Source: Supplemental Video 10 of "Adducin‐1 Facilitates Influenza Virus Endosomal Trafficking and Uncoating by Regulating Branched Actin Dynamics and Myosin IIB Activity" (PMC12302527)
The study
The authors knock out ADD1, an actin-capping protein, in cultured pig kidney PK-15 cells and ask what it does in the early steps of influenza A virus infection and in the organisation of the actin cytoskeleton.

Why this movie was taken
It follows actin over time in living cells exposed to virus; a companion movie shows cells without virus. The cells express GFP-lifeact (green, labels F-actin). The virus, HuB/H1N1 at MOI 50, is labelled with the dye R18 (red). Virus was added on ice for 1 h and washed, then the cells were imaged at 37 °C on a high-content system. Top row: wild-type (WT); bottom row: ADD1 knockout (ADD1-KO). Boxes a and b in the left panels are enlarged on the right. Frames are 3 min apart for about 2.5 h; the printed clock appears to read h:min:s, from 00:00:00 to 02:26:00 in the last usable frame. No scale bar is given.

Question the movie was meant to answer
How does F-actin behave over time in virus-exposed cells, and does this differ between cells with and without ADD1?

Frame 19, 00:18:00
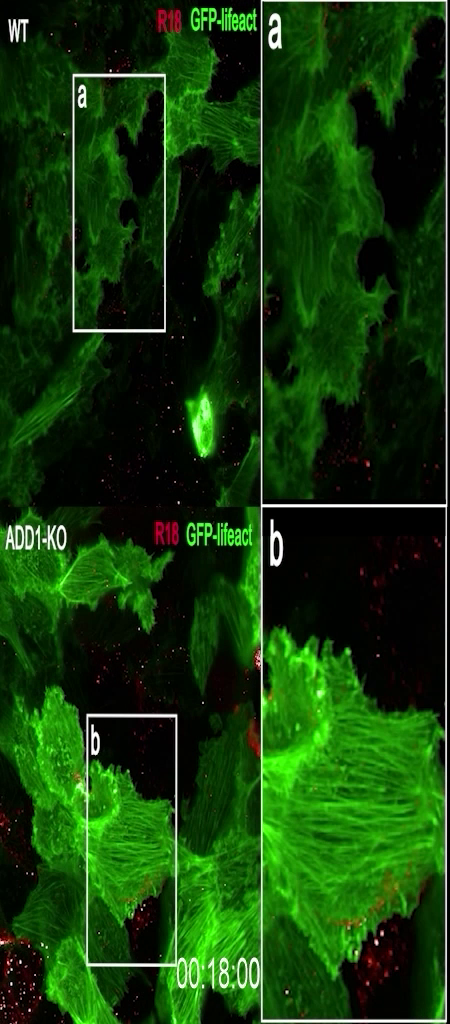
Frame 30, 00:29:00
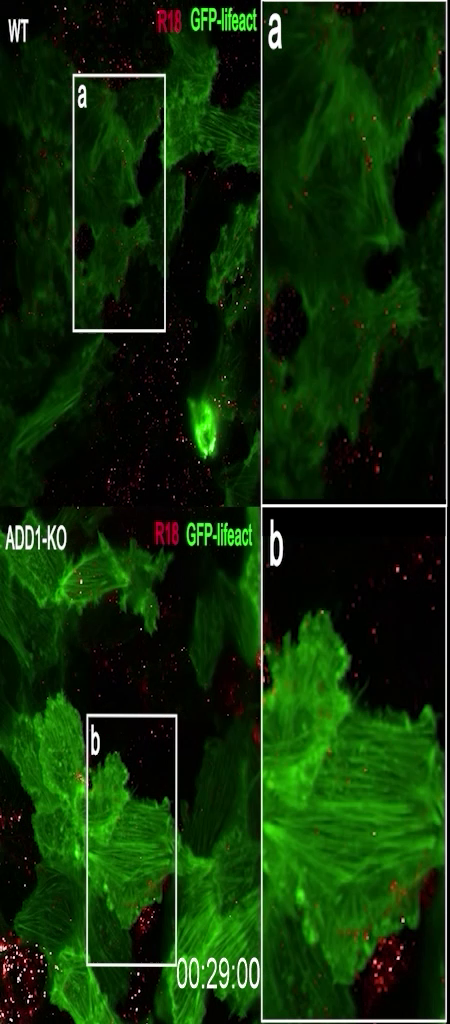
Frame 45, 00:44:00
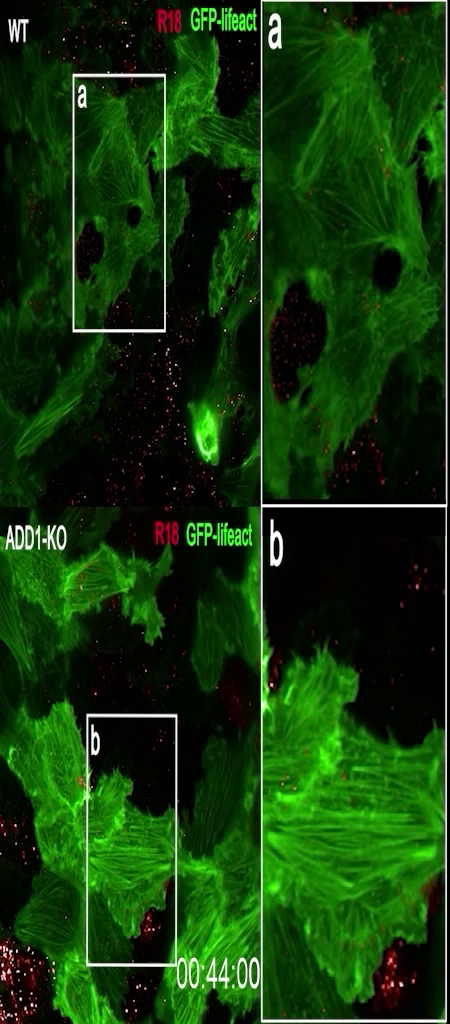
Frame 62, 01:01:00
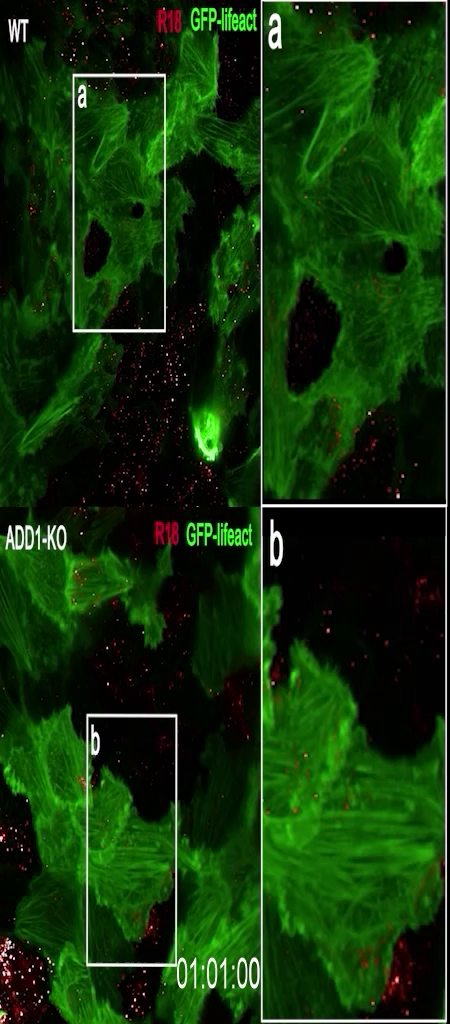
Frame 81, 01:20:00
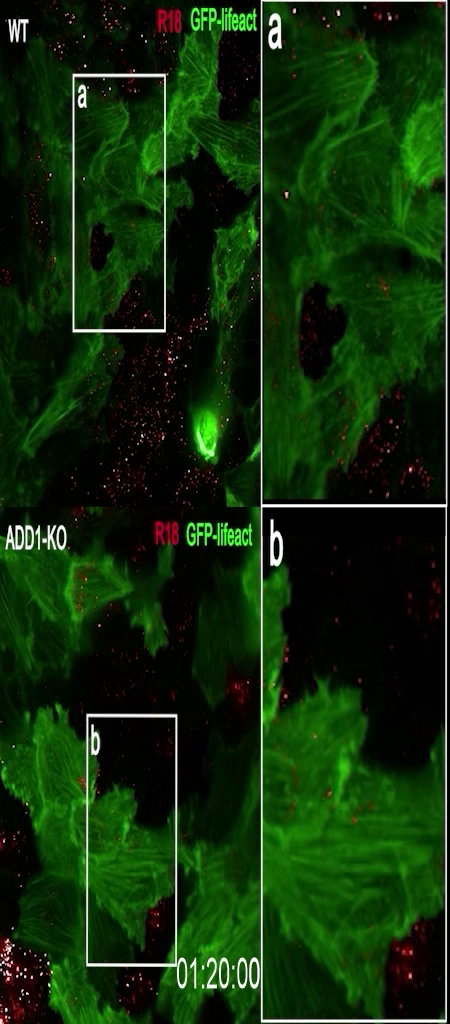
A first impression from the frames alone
R18 is most conspicuous where lifeact is weak. Seen: in both genotypes, puncta become numerous over weakly labelled areas while many strongly labelled cells carry few, despite sharing the same inoculum. The background does not explain this. Inference: high lifeact expression may reduce binding or uptake, transfected cells may differ in surface or cell state, bright GFP may hide R18 in the merge, or some of these areas may be bare substrate holding virus. If expression affects virus handling, comparing WT and KO lines with unequal lifeact levels would be confounded.

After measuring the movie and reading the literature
Virus spots favour dim areas, but only patchily
Dye-labelled flu particles look most numerous where the actin marker is faint, but only five of nine faint patches carry more than the bright areas do, so a link between marker level and virus uptake is not shown.

In both fields R18-labelled particles are most obvious where lifeact-GFP is faint. The strongest test of that as a general rule came out mixed: only 5 of 9 dim patches carry more puncta than the bright areas of their field, 2 of 6 in WT and 3 of 3 in KO, one of those by a negligible margin. Four dim WT patches are almost empty. The correlation over cell-sized blocks is borderline in WT (rho -0.35, p 0.046), not significant in KO (p 0.083), and disappears in WT without the lower-centre patch.

The pooled impression is nevertheless in the pixels. The dimmest areas carry 1.10 (WT) and 1.40 (KO) puncta per 1000 px, against 0.23-0.58 at green levels 30-100, where the virus-free Movie S9 itself gives 0.20-0.51 from actin edges. The pooled sign is the same in 36 of 36 late images of each field, which are not independent. Spots pasted over bright green are recovered about as often as over dim green, so masking is unlikely to be the main cause; original channel scaling is unknown.

Are the dim areas cells? Some show faint outlines and stress fibres when brightened. In Movie S7, the one suitable repeat, a GFP-black region carrying quantum-dot virus is a cell by DIC, and smooth glass beside it has no counted spots. It holds 8.7 spots per 10,000 px against 5.1 over lifeact-positive area, one cell against one, and an earlier uncorrected count went the other way. In the main movie spot turnover points to cells but is partly detection flicker, and some WT spots persist, so bare gaps are not excluded.

I favour ordinary variation between cells in a line with uneven reporter expression (about 55%), with a few virus-rich patches that happen to be lifeact-poor. Focus remains open, since the movie shows one plane at basal fibres and S6 suggests much virus towards one face (not counted). An inhibitory effect of lifeact is possible but untested: its dose effects on actin are published (PMC6397297), without a link to virus entry there. Deciding needs z-stacks, brightfield, raw channels and free-GFP cells.

In the passages read, the source paper uses this movie only for lifeact intensity; Figure S6a, its plot, could not be opened. Equal binding and internalisation are reported for WT and KO without the reporter. What remains is a caution: reporter level differs widely between cells of a sorted, cloned line, so boxed cells should be compared at matched lifeact.

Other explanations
1. High lifeact lowers virus binding, uptake or dye dequenching (about 13%). For: pooled excess in both genotypes; S7 ratio about 1.7; published dose effects of lifeact on actin (PMC6397297). Against: 4 of 6 WT dim patches nearly empty; KO block test fails; bright cells also gain clusters. The deciding test (raw red per segmented cell against GFP, with free-GFP cells) cannot be run on this file.
2. Focus or cell height (about 17%). For: the plane shows basal stress fibres, and S6 side views suggest much virus towards one face (viewed, not counted); puncta become visible while faint outlines fade. Against: S7 shows virus in the bright and dark cell in one plane. Needs z-stacks; not testable here.
3. Virus on bare substrate (about 10% as main cause). For: part of the WT lower-centre spots persist; no brightfield, so gaps in this movie may be bare. Against: faint cell structure in several dim areas; 0 spots on smooth glass in S7, though only about 3,600 px was examined.
4. GFP masking, compression or display scaling (about 5%). Against: injected spots are recovered as often over bright green; S9 has almost no dim-area detections. Original channel scaling is unknown and recovery is uneven.

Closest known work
PMC6397297 (opened, passages) is the nearest: lifeact changes stress fibres, morphology, migration and mechanics by dose in individual transduced cells. Same: uneven reporter level within a culture matters. Different: no virus entry; the search words for infection and endocytosis found no such test.
PMC4673863 (not opened, abstract): large cell-to-cell variability in influenza infection. Different: viral RNA and progeny, not particle load.
PMC8576398, PMC5690639 (not opened, abstracts): lifeact artefacts in heart and neurons.
PMC12302527 (source, opened, passages): equal mean binding in WT and KO.
Left as new: only the uneven co-distribution of R18 and lifeact in two fields, without a proven cause. Four title/abstract searches found no paper relating lifeact level to influenza load; a shallow search.

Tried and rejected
Threshold 18 counted actin edges: inverted-contrast peaks were as common in bright areas, and virus-free S9 gave many bright-area detections even at 25 and 40. Median green was inflated by white puncta cores in the KO lower-left cell; replaced by a 25th percentile. A first S7 count gave a false lifeact-positive excess (6.9 against 1.3 per 1000 px) from actin edges; requiring real red and comparing with virus-free panels corrected it. The corrected S7 direction therefore depends on the detector. The first analysis run returned nothing. Pooled pixels and 36 of 36 images were not used as independent samples. Spot turnover was downgraded because flicker can mimic it.

